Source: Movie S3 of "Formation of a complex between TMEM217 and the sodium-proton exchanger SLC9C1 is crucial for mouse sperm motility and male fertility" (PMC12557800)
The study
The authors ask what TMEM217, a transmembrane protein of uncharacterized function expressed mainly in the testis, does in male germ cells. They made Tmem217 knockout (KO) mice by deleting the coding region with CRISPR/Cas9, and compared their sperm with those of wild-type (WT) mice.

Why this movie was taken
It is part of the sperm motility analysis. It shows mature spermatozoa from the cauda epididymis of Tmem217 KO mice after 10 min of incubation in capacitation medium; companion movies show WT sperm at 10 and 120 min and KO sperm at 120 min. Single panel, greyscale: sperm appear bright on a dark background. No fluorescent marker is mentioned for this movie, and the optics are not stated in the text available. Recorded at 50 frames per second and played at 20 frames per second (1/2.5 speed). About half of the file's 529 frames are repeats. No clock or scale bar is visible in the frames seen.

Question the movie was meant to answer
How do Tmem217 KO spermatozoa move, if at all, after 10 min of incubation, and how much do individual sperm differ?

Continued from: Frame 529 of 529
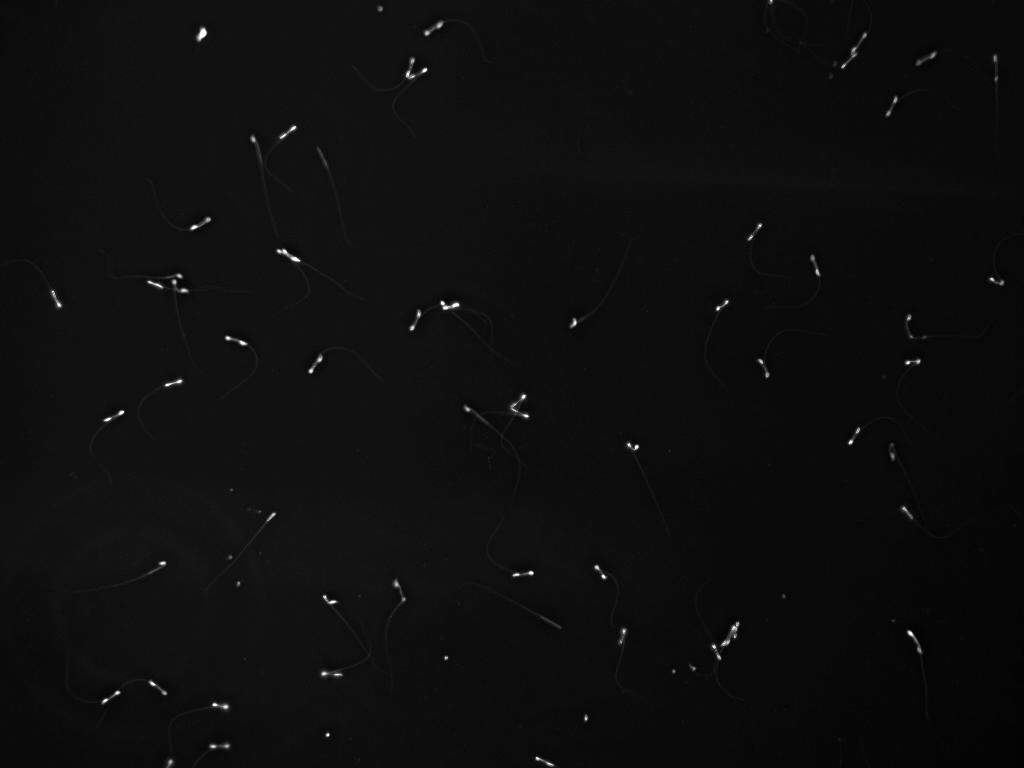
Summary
A sperm tail swims when axonemal dyneins, powered by ATP, slide microtubule doublets in alternation so that bends travel tailward. At 50 frames per second, with no repeated frames found, the movie covers about 10.6 s. From the start, one knockout sperm swam head-first with its head and midpiece swinging. It averaged very roughly 18 µm/s, varying from 10 to 35, until about 6.6 s, then 55–60 µm/s until about 9 s after passing an overlapping pair, then slowed beside a folded, quiet cell. A second swimmer appeared at the field's edge around 6.5 s and kept roughly 50–70 µm/s to the end, crossing the first swimmer beside that quiet cell. Two more cells beat at the field's edges with little progress, one leaving and one entering. One sperm flicked its tail on and off with its head nearly fixed, and another folded near its head to one side and then the other without travelling. Most others held arcs, straight tails or folds. Some axonemes therefore make thrust without TMEM217, while most cells show no visible propulsive beating. Speeds assume a normal mouse sperm length.

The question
The movie answers this largely. At 10 min, knockout sperm range from swimming to nearly motionless. Two clearly swim (frames 1–529 for the first, about 325–529 for the second), and two edge cells beat and creep (from frame 1, and from about 375). One beats in place, a few bend slowly or change head angle (frames 265, 331, 453, 529), and the majority of about 50 stay in place with little shape change (compare frames 1 and 529). In the wild-type companion movie at 10 min, more than nine in ten tracked heads are on the move over any half second, typically at 150 µm/s or more, against about one in twenty here. Bending is thus possible without TMEM217, but sustained progress is rare and slow. One short field per genotype cannot give a population rate or separate quiescent from dead cells.

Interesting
1. The first swimmer roughly triples its speed after about 6.6 s, and its fastest stretches coincide with quicker head swings, from about 2–3 to 6–7 per second. A rise in dynein switching rate fits best, but release from brief contact or surface drag, or a change in swimming plane, could contribute. I am confident of the change, not the cause. High-speed 3D tracking with calcium imaging would help.

2. A number of quiet sperm bend sharply near the head or around the end of the midpiece, where a bright spot often sits. Mouse sperm lacking the volume-regulated channel subunit LRRC8A also have angulated tails and excess cytoplasm [PMC6066314], so an ion or volume problem is possible. At least one still wild-type cell is folded too. I am moderately sure of the shape and unsure of the cause. Wild-type counts, altered osmolarity and demembranation, which should relax swelling-induced bends, would test it.

3. The slow folder passes from a fold on one side, through straight, to a fold on the other about every 3 s. This could mean proximal sliding without wave propagation, as with weak cAMP or ATP, or a folded cell slowly rolling. I am fairly sure it alternates; the mechanism is a guess. In the companion movie of knockout sperm given dbcAMP and IBMX for 10 min, more cells move (about a quarter over half a second), which favours a cAMP shortfall in at least some cells. Measuring cAMP and ATP, and reactivating demembranated sperm with ATP, would separate signalling, fuel and axonemal faults.

